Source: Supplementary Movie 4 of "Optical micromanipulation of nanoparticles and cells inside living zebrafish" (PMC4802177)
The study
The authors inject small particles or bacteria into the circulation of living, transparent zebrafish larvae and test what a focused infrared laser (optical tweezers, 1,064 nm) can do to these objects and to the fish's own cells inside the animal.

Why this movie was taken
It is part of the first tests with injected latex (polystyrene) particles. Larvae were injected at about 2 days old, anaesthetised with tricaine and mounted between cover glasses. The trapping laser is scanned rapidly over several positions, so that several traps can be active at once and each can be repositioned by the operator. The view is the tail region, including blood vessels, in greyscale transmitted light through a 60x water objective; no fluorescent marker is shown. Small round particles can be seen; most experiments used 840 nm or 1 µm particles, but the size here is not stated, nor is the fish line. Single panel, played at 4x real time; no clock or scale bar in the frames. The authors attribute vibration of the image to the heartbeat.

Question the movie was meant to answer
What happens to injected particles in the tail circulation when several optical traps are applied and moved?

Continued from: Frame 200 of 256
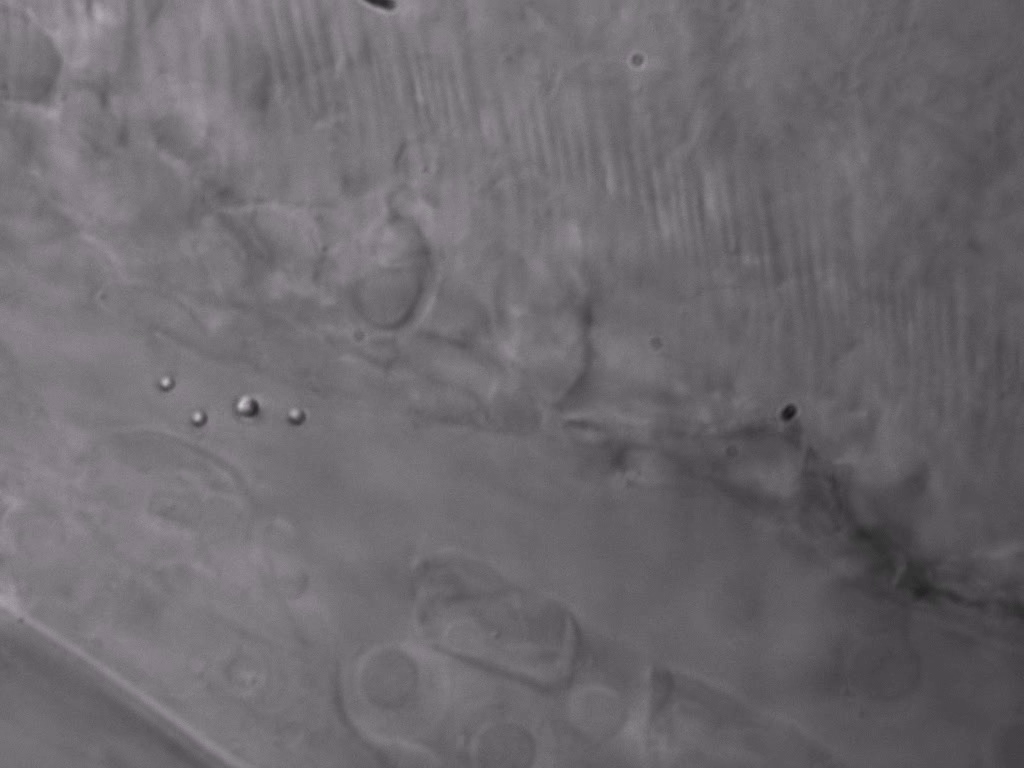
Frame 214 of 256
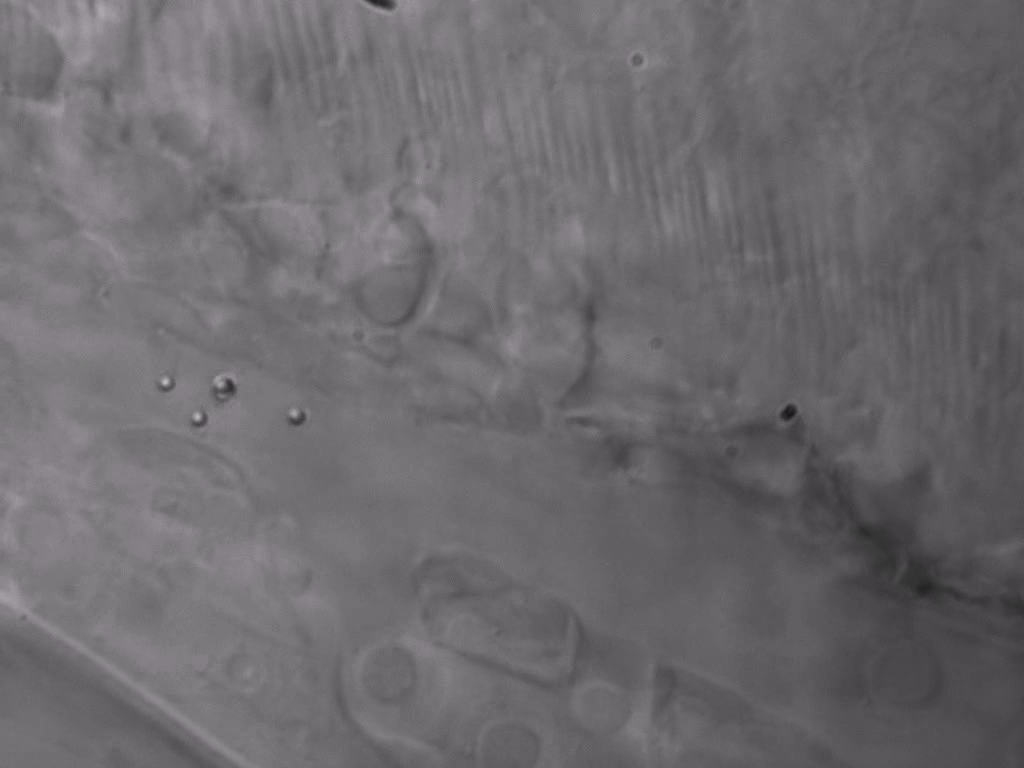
An optical trap is still steering the large bead through slow blood, and that bead now shows signs of being more than one particle. It glides about its own width obliquely up the strip toward the muscle margin, then stops between the small beads by about frame 206. Farther along the lumen, the large rounded shadow, probably a blood cell, creeps about a quarter of its width the other way, so this move opposes a weak flow.

Once the bead has stopped, a small ring abruptly appears at its lower edge in the last image of the interval. A free particle may have been drawn into the same trap, or a cluster already stacked along the beam axis may have tilted, exposing a deeper member. Either fits the earlier growth of this bead better than a simple depth shift, but neither is proven.

The tissue again shifts slightly while all three small beads stay put, adding support for optical holding.

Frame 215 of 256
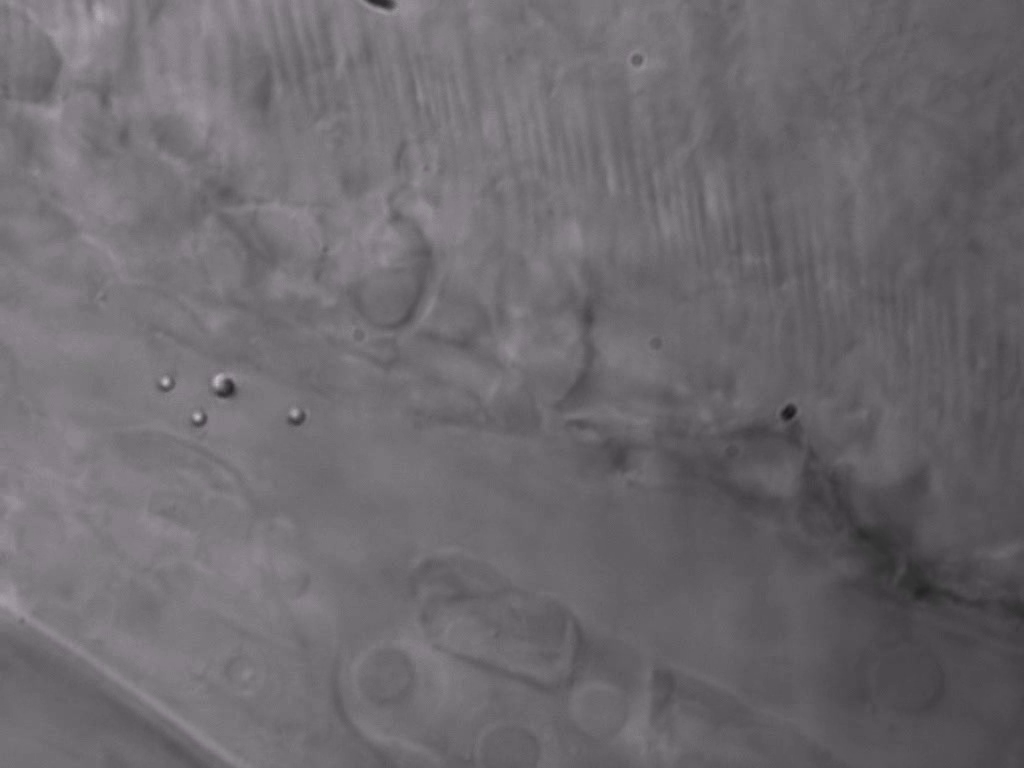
The large trapped bead has probably realigned within its trap. The small ring at its lower edge is gone after a single image, and the bead again has a smooth outline, still wider than its neighbours, without having moved appreciably. Two beads sharing one trap commonly stack along the beam axis, so a tilted pair snapping back upright would fit, as would a newly drawn-in particle settling into line. A free particle passing above or below and leaving is also possible. The change falls within a single step, so I cannot choose between them, and the ring alone is weak evidence for a joined pair.

The surrounding membranes and channel cells shift together by roughly a fifth of a small bead's width, probably with the heartbeat pulse or a slight body movement. All four beads hold their positions, again as expected if the traps, rather than the vessel wall, set where they sit.

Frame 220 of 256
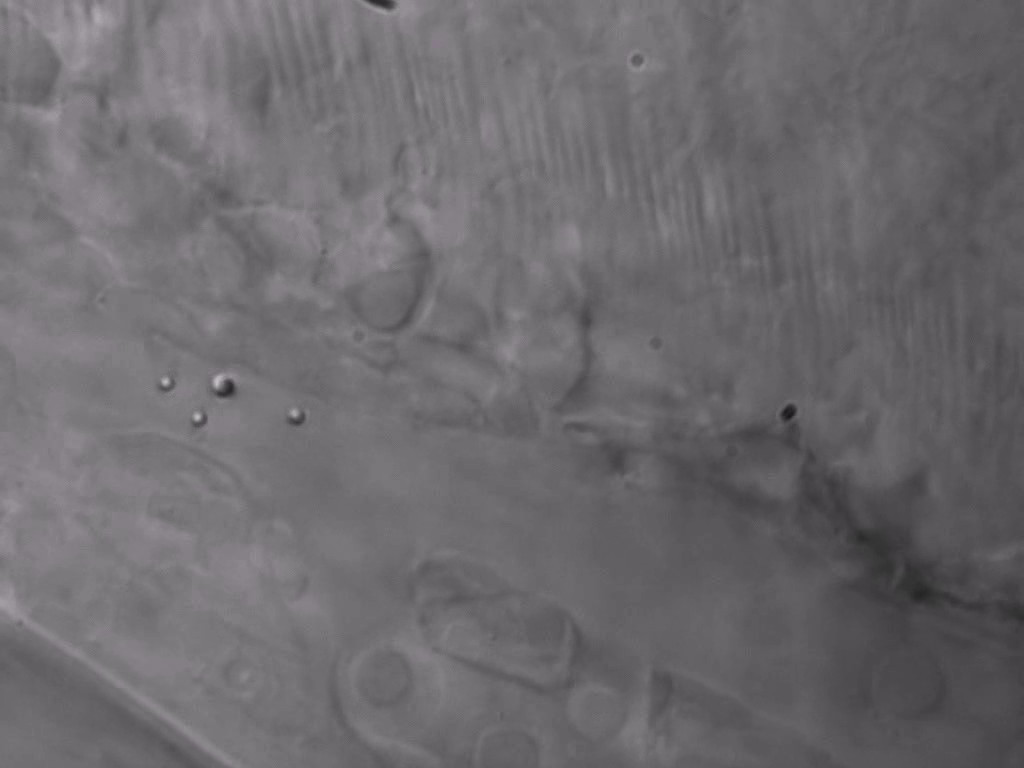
The four beads stay parked in their traps while blood is almost at a standstill. The rounded cells in the curved channel keep their places relative to its walls, and the large out-of-focus blood cell farther along the lumen shows no clear advance of its own. Drag on the beads is therefore probably very weak, so their stillness says little about trap strength over this interval.

The membranes, muscle-side cells and channel cells again shift together by only a fraction of a small bead's width, probably from the heartbeat pulse or a slight body movement. None of the beads follows, which fits optical holding better than attachment to the vessel wall, though the shift is too small to exclude a loose tether.

The large bead keeps its smooth outline and the ring does not return. Whatever produced it, the particle or pair now sits stably in the trap.

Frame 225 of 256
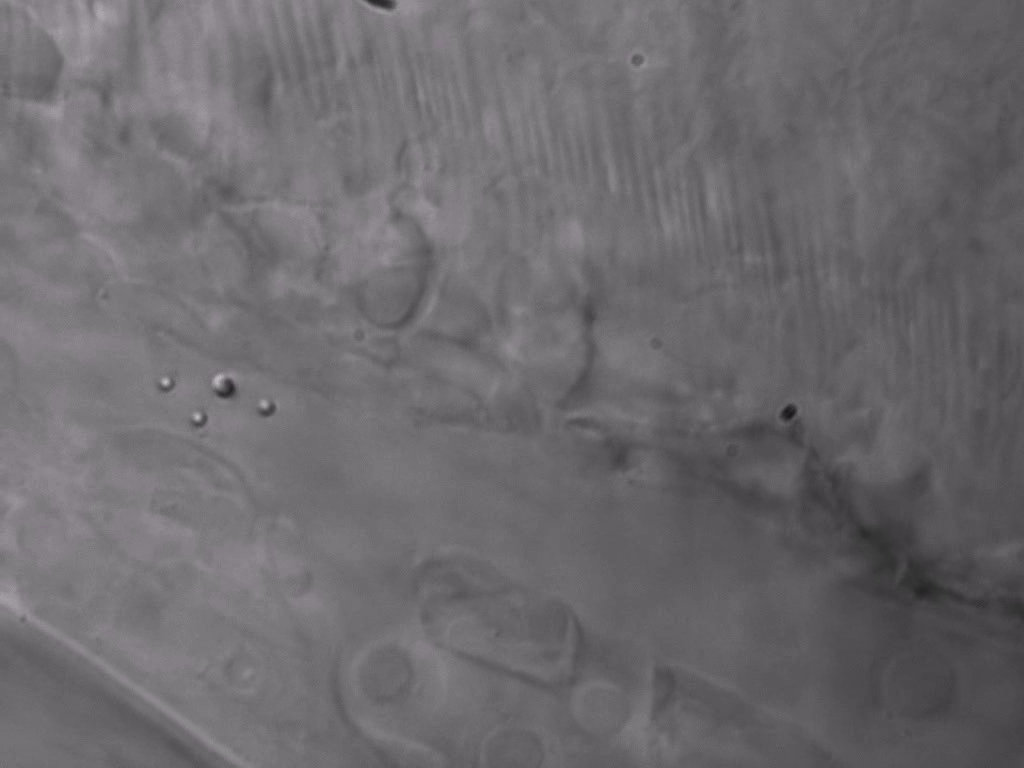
A separately steered trap has drawn the small bead farthest along the strip back toward the other three, shifting it about one and a half bead widths, mostly lengthwise and slightly toward the muscle margin. The bead smears into a faint oval partway, then regains its sharp, round outline and stops beside the large bead. The smear is probably motion blur, though a brief loss of focus as the bead lagged behind its moving trap could add to it. Its quick recovery shows that the trap kept hold of it.

Plasma does not explain this move: the other three beads stay exactly in place, and the large out-of-focus blood cell creeps, by at most about a tenth of its width, the opposite way. With flow this weak, the move again shows selective steering more than resistance to strong drag.

The tissue again shifts slightly as a unit without carrying the stationary beads. The channel cells barely advance, and the vessel walls keep their shape.

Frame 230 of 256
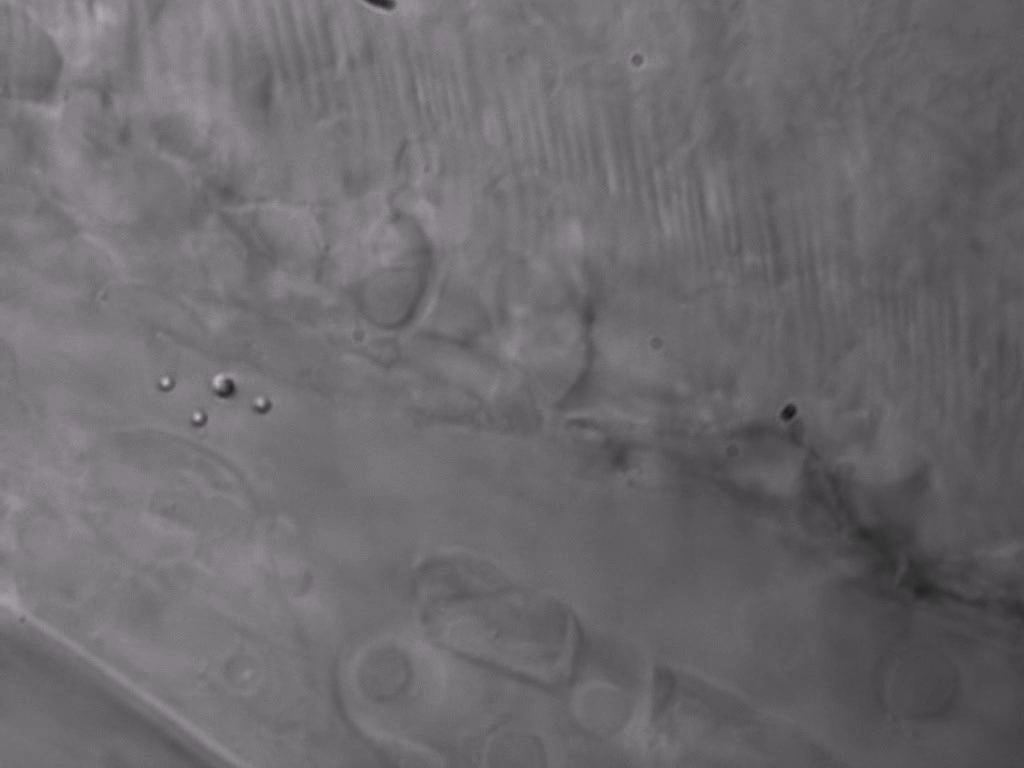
A steered trap is probably making a fine adjustment to the small bead it has just brought back. That bead moves in one step by roughly a quarter of its width, further along the same path toward the large bead and slightly toward the muscle margin, then holds. The other three beads do not move. Plasma drag or a body movement should have affected neighbours this close together, so a small operator correction fits best. The bead settling late into its trap after the previous, longer move is also possible.

Blood is still nearly stationary. The large out-of-focus blood cell shows no clear advance, and the rounded cells keep their places in the curved channel. Drag is therefore weak, and this step shows the precision of positioning more than the strength of the trap. The tissue again shifts only slightly, and the vessel walls keep their shape. The large bead's outline is unchanged, so whatever it contains remains stably held.

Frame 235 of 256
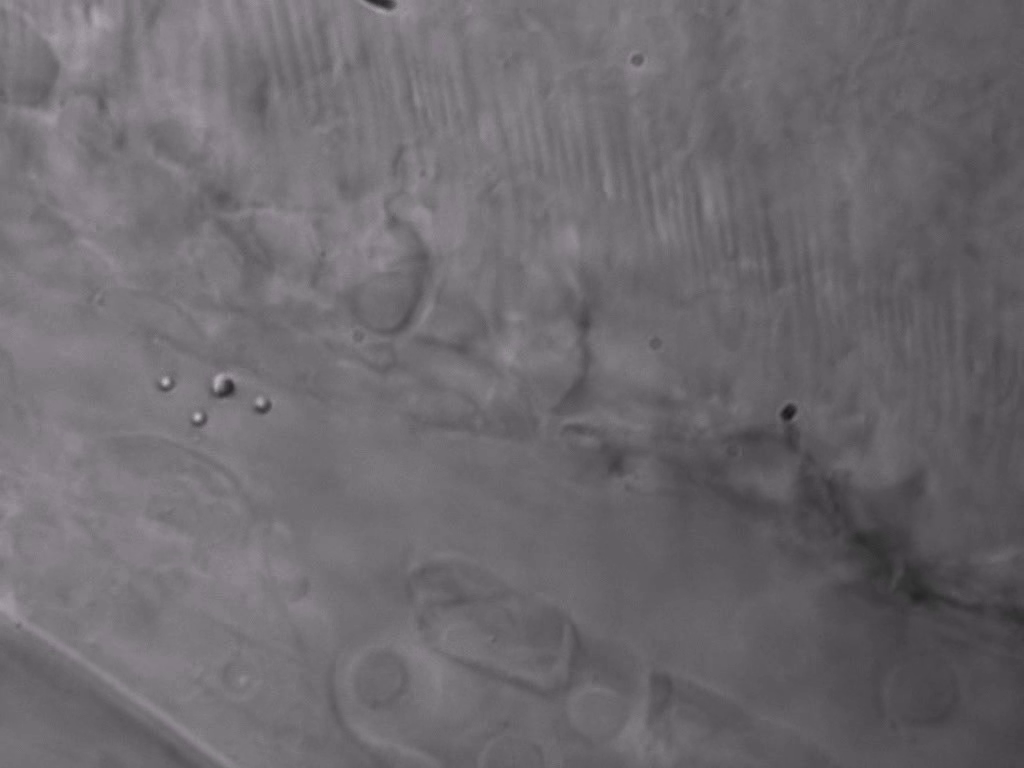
The traps are holding all four beads fixed while the tail moves around them. The channel cells, the membranes beside the muscle and the outer body boundary shift together by about a third of a small bead's width, away from the muscle, while the bead arrangement stays in place. The shift comes in one step and does not reverse over this interval, but the tissue has swung back and forth along this axis throughout the movie at a nearly regular spacing. A heartbeat-driven wobble, sampled too sparsely to give the true heart rate, therefore remains the best explanation, on top of a slow drift of the larva. Beads attached to endothelium should have moved with the wall, which adds support for optical holding.

Blood remains nearly still. After allowing for the tissue shift, the large out-of-focus blood cell creeps at most about a tenth of its width away from the beads, and the channel cells keep their places. Drag is therefore a weak test of the traps. The large bead's shading alters slightly at the same step, perhaps from a small tilt or depth change, but too little to show whether it is a pair.

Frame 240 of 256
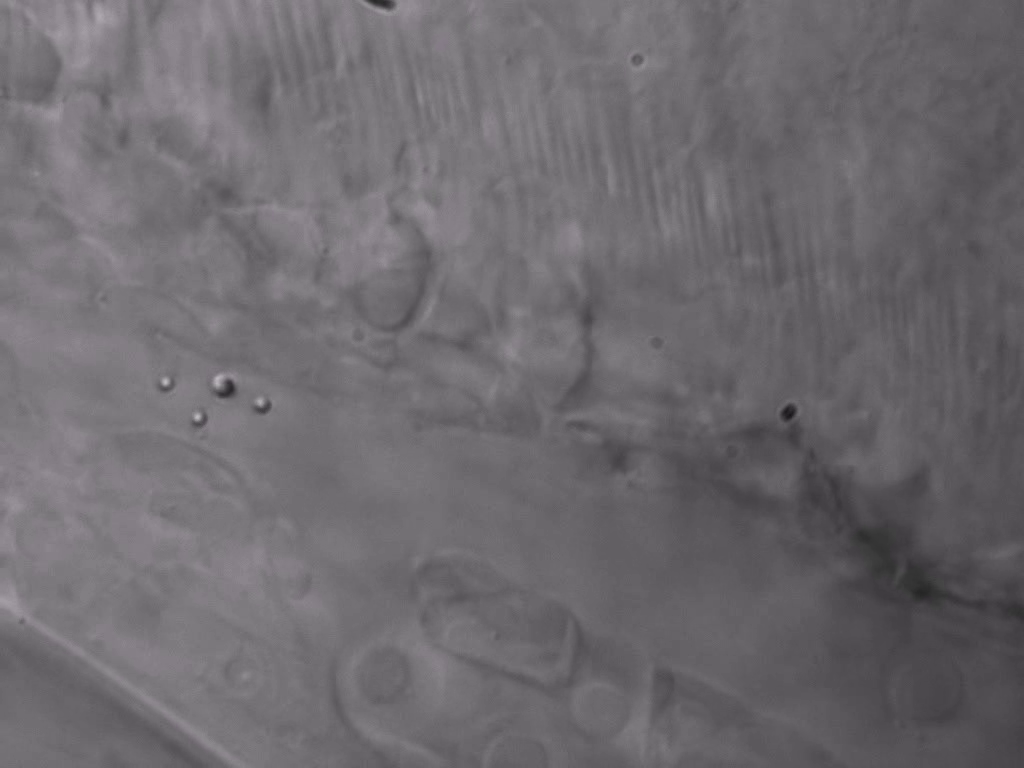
The traps keep all four beads parked while the tail shifts back around them. The channel cells, the membranes beside the muscle and the outer body boundary move together by about a quarter of a small bead's width, mainly toward the muscle, while the bead arrangement stays in place. This reverses most of the previous shift, as the swing of a recurring, probably heartbeat-driven wobble should. The beads ignore motion in both directions, which adds support for optical holding over attachment to endothelium.

Blood remains almost still: the channel cells and the large out-of-focus blood cell mostly just ride with the tissue, so drag on the beads is probably weak. The large bead's shading changes back at the same step. Its repeated change with the tissue suggests that it tilts or shifts slightly in depth as the tail moves, or that the tissue in the light path alters its image; this does not show whether it is a pair.

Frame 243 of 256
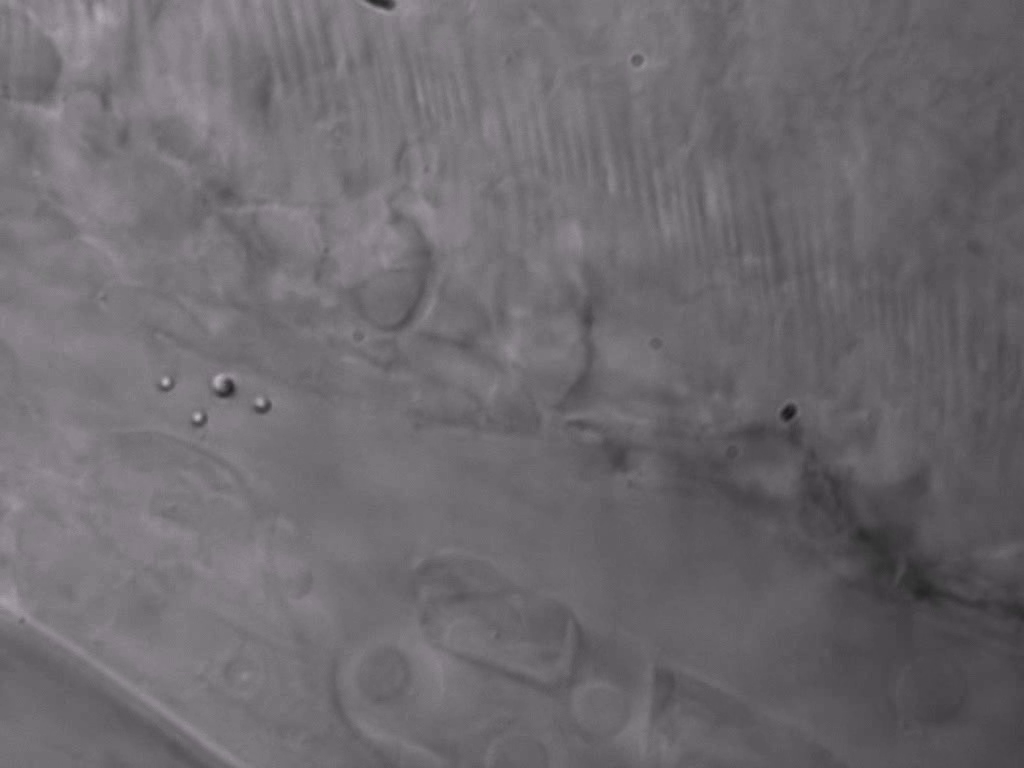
The traps keep all four beads parked, and the system hardly changes. The bead arrangement is the same throughout, and this time the tail barely moves sideways. The channel cells and the outer body boundary stay within a small fraction of a bead's width of their earlier positions, so this interval adds little to the case against wall attachment.

The thin membranes between the beads and the muscle become slightly more distinct while the beads stay equally sharp. The tissue may have moved a little in depth past beads held at a fixed focus, but the change is close to the limit of what I can judge.

Blood is still nearly stagnant: the large out-of-focus blood cell creeps less than a tenth of its width away from the beads. The large bead's shading again varies only slightly, which leaves the joined-pair question open.

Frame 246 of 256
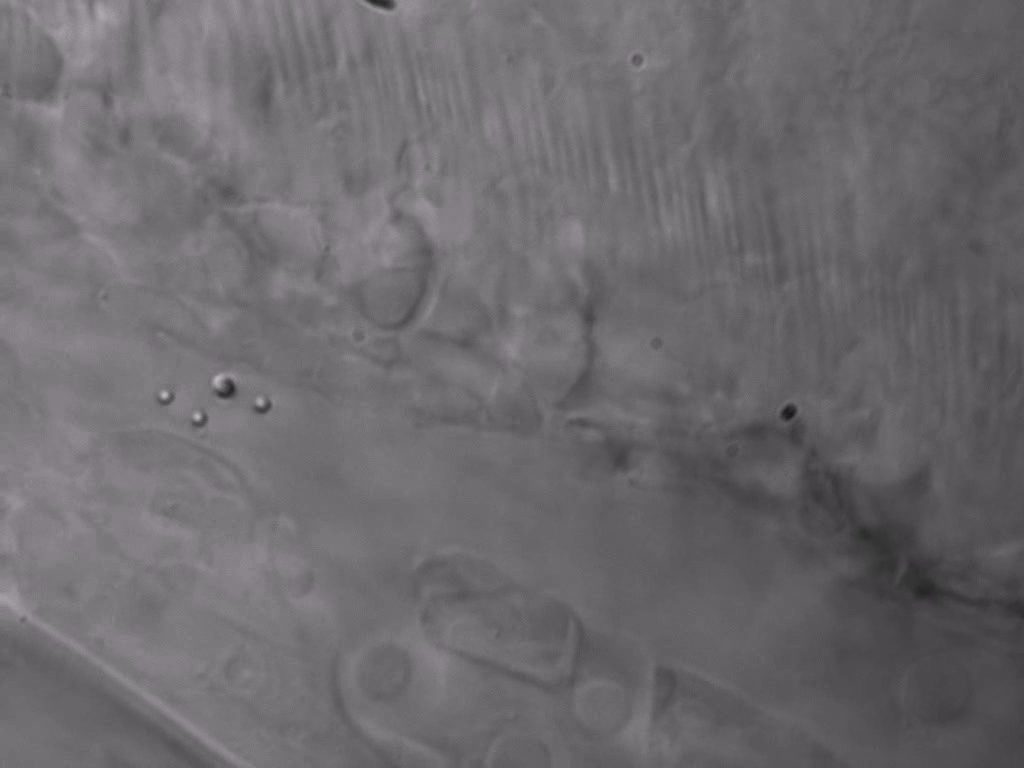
A separately steered trap has moved the small bead at the end opposite the one recently brought back. In a single step it shifts by about three quarters of its own width, across the strip and away from the muscle margin, toward its nearest small neighbour. It then stops, still sharp and round, while the other three beads stay in place.

This is the outermost small bead, which has stood still through many swings of the tissue since it was first steered away from its original place. Moving it again shows that it had not become stuck during that long hold. The move does not follow the tissue, where the membranes and muscle-side cells shift only a small fraction of a bead's width and slightly the other way, toward the muscle.

Plasma does not explain it either: the large out-of-focus blood cell creeps less than a tenth of its width, lengthwise. With drag this weak, the step again shows selective steering, not trap strength. The vessel walls keep their shape.

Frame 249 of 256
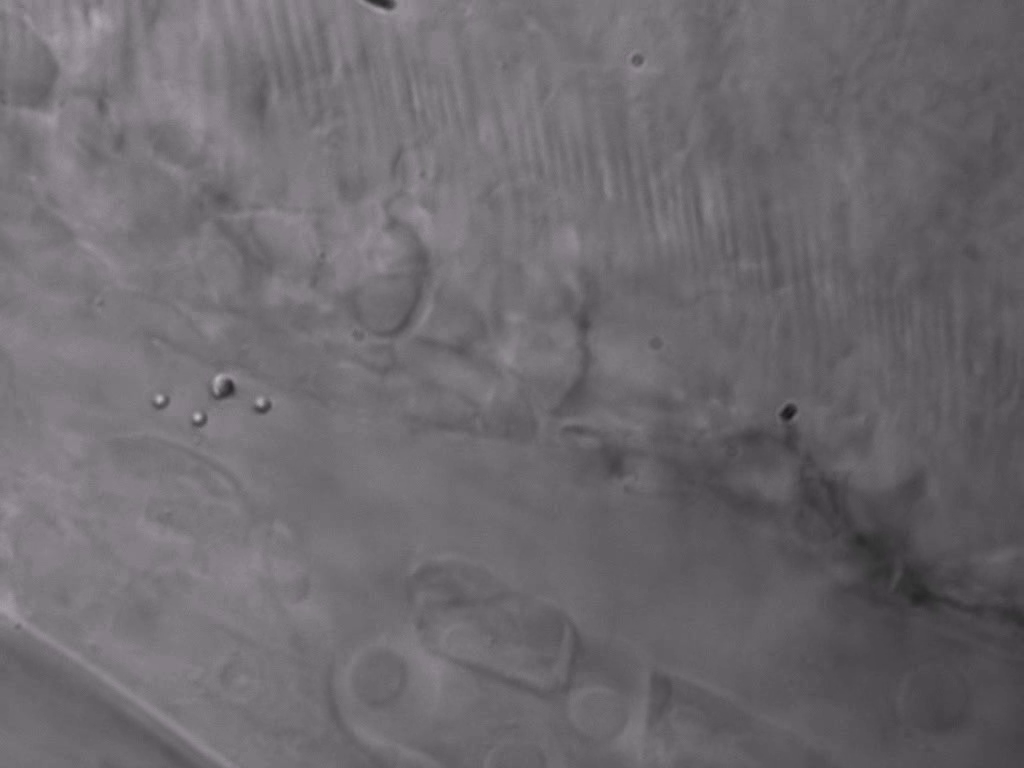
The end bead that had just been moved shifts again, by about a third of its width and mostly away from the muscle margin, while the other three stay exactly in place. This time the evidence is less clean. In the same step, the membranes, muscle-side cells and channel cells shift in nearly the same direction, by a similar or slightly larger distance. A steered trap finishing its previous move would fit, but so would a bead loosely touching the vessel wall and being carried with it. Since this bead ignored several earlier tissue shifts, firm adhesion remains unlikely, and I favour an operator correction that coincided with the body movement.

The three beads that stay put again behave as if optically held. Blood adds almost no drag, because the channel cells and the large out-of-focus cell mostly just ride with the tissue. The large bead's shading changes in the same step, with a brighter crescent along one lower edge, perhaps from a small tilt in its trap; this still does not show whether it is a pair.

